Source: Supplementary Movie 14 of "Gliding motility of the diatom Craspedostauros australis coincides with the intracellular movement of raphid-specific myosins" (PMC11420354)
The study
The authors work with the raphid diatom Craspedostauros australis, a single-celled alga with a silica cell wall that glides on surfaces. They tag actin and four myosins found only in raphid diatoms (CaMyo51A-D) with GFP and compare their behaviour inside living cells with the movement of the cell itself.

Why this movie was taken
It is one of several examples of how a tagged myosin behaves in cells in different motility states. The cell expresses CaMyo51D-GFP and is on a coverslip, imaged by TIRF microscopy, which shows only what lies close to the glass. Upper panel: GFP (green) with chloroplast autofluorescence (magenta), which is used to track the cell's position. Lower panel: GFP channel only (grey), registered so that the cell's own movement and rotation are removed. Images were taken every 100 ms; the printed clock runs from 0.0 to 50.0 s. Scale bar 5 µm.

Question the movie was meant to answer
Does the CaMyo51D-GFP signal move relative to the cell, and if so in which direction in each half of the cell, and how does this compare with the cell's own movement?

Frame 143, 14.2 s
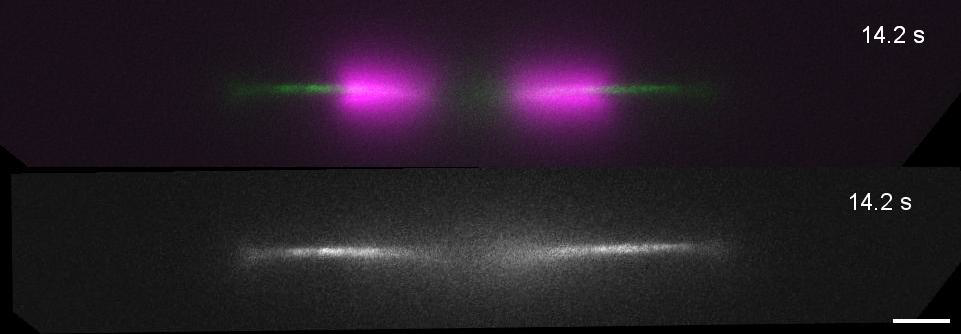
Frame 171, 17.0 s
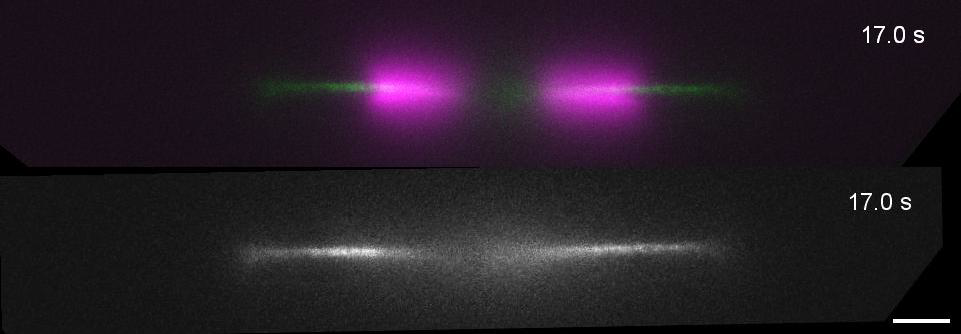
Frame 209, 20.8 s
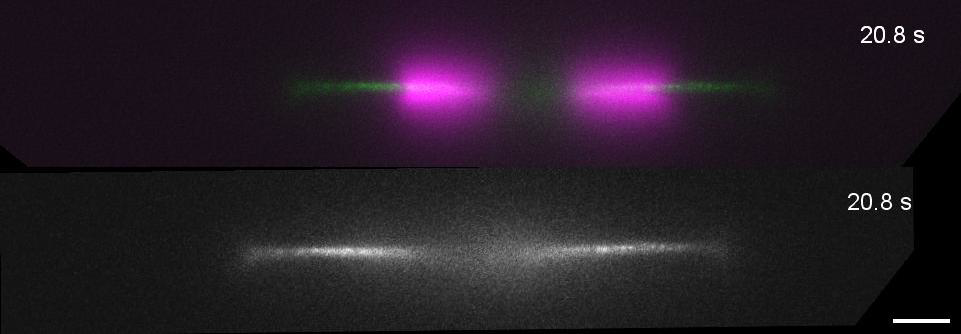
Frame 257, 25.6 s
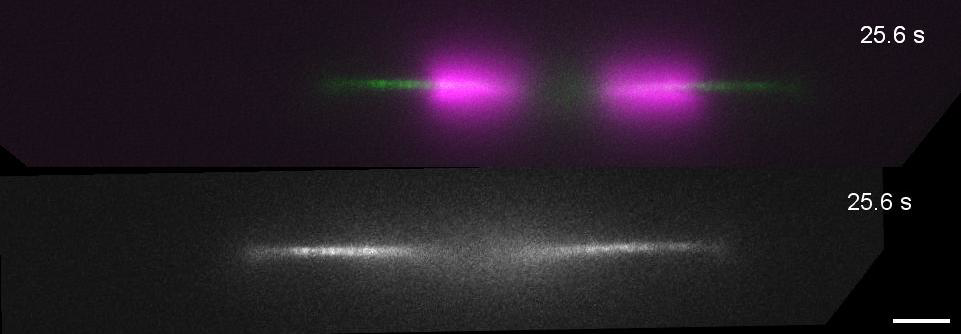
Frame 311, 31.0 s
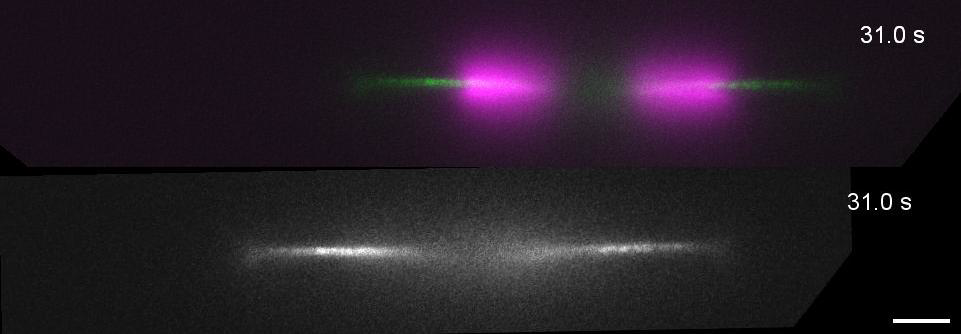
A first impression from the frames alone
CaMyo51D streams from both poles toward the centre while the cell glides steadily one way. Seen (frame-by-frame notes): leading-half clusters run rearward and trailing-half clusters run inward, with the glide, for about 36 s, and the cell never reverses. Trailing clusters therefore move forward over the glass faster than the cell does. Established model: motors coupled to gripping strands should move opposite to the glide. Inference: the trailing CaMyo51D is unloaded, is cargo of other motors, or is a losing brake. The direction seems to be set by the cell half (pole to centre) rather than by the glide, which could mean mirror-symmetric actin polarity with one CaMyo51D direction. One cell cannot settle this.

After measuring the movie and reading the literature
Diatom motors stream inward from both cell ends
In one slowly gliding diatom, a tagged motor protein streams from both tips toward the middle, so in the rear half it runs the same way as the cell; the authors show and discuss this themselves, and in another of their movies the flow in one cell half switches direction.

Force, load and actin polarity cannot be tested in these movies, so every mechanism below is inference.

The first reader saw CaMyo51D run from both poles toward the middle of a cell gliding steadily right. That is correct for this one cell. The cell travels 33 µm in 50 s without reversing. In frames 101-461 flow is inward in 15 of 15 windows in each half; over the whole movie it is inward in 20 of 20 windows in front and 18 of 20 behind, the exceptions being weak. Relative to the cell, the leading flow is about 1.25 µm/s rearward and the trailing flow about 1.0 µm/s forward. In the unregistered panel the trailing spots advance over the glass at 1.6 µm/s, faster than the cell's 0.58, so registration did not create the motion.

It is not new. Fig. 6b plots this very cell with arrows on both inward flows. The paper says opposed movement is rare in smooth gliding and reads it as opposing forces in a tug-of-war.

Other movies behave as the paper says. In Movie 6 the same motor runs rearward in both halves. In Movie 12, CaMyo51B opposes the glide and flips on reversal. Movie 13 shows inward flow in both halves in only 2 of 6 windows. Sustained inward flow with steady gliding therefore recurs in 0 of the 4 movies opened.

The reader's further idea, that the cell half alone fixes the direction, is contradicted by one cell. In Movie 15 the right half flows outward in 8 of 8 windows up to 79 s and inward in 6 of 6 from 79 to 139 s, while the cell outline shows no matching drift. One half can carry both directions. Filaments of both polarities, more than one bundle or another motor could do this; the authors list such options.

Whether the trailing flow is a brake or simply not gripping stays open. A brake might slow as the cell speeds up; instead the relation was positive and, in a stricter test, not significant. Raphe branches gain and lose contact in this species, so an unengaged trailing branch is a fair rival.

One residue remains: in Movie 15, beyond the plotted 60 s, both halves flow leftward at 89-109 s while the cell is nearly still, and gliding to the right starts at about 112 s. That is one event with a weak left-half signal.

Overall: a real observation, already published by the authors, plus a modest correction to the reader's polarity idea.

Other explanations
(1) Trailing CaMyo51D is unengaged or unloaded, for example because that raphe branch is not gripping: about 0.3. For: no inverse relation with cell speed; C. australis switches between one- and two-raphe contact, losing traction in either. Against: no contact or load is imaged here.
(2) Trailing CaMyo51D is cargo of another motor: about 0.1. Untested; needs a second colour.
(3) Direction fixed by cell half (mirror-symmetric polarity): about 0.1 as stated. For: constant direction in each half of this one cell. Against: the S15 switch and the shared direction in S6.
(4) Registration or drift artefact: below 0.02. A shift moves both halves the same way, and the raw panel agrees.
(5) Bulk actin flow: unlikely; the authors report no net GFP-actin movement over 25-30 s; I did not re-measure it.
Probabilities of (1)-(3) and the brake are rough and overlap.

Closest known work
Nearest: PMC11420354 (source, opened): same movie, same observation, and the same tug-of-war reading. Left as new: only per-half and over-glass speeds, and the switch in the unplotted part of Movie 15. PMC13056149 (opened at passages): one- and two-raphe contact and raphe tug-of-war in the same species; no myosin imaging in passages read. PMC11962607 (opened at passages): gliding states in five species, cites the source for myosin. PMC10547550 (opened at passages): gliding force in a non-photosynthetic diatom; nothing on opposed myosin flow in passages read. Harbich's opposed-raphe report is known only as cited in the source, not opened.

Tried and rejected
A link between flow speed and cell speed: failed the stricter test (a check v). "Outward in both halves for 0-60 s" in S15: narrowed to 20-59 s, since the left half is +0.10 at 0-20 s. "Both halves leftward for 28 s" in S15: narrowed to 89-109 s. Artefacts rejected: registration, noise, repeated frames, drift in S15. S12 speeds up to 9.5 µm/s and the S6 speeds may be aliased between neighbouring stripes; only their direction, which the figures also show, is used. A first attempt at the windowed test crashed on a formatting error and was rerun.

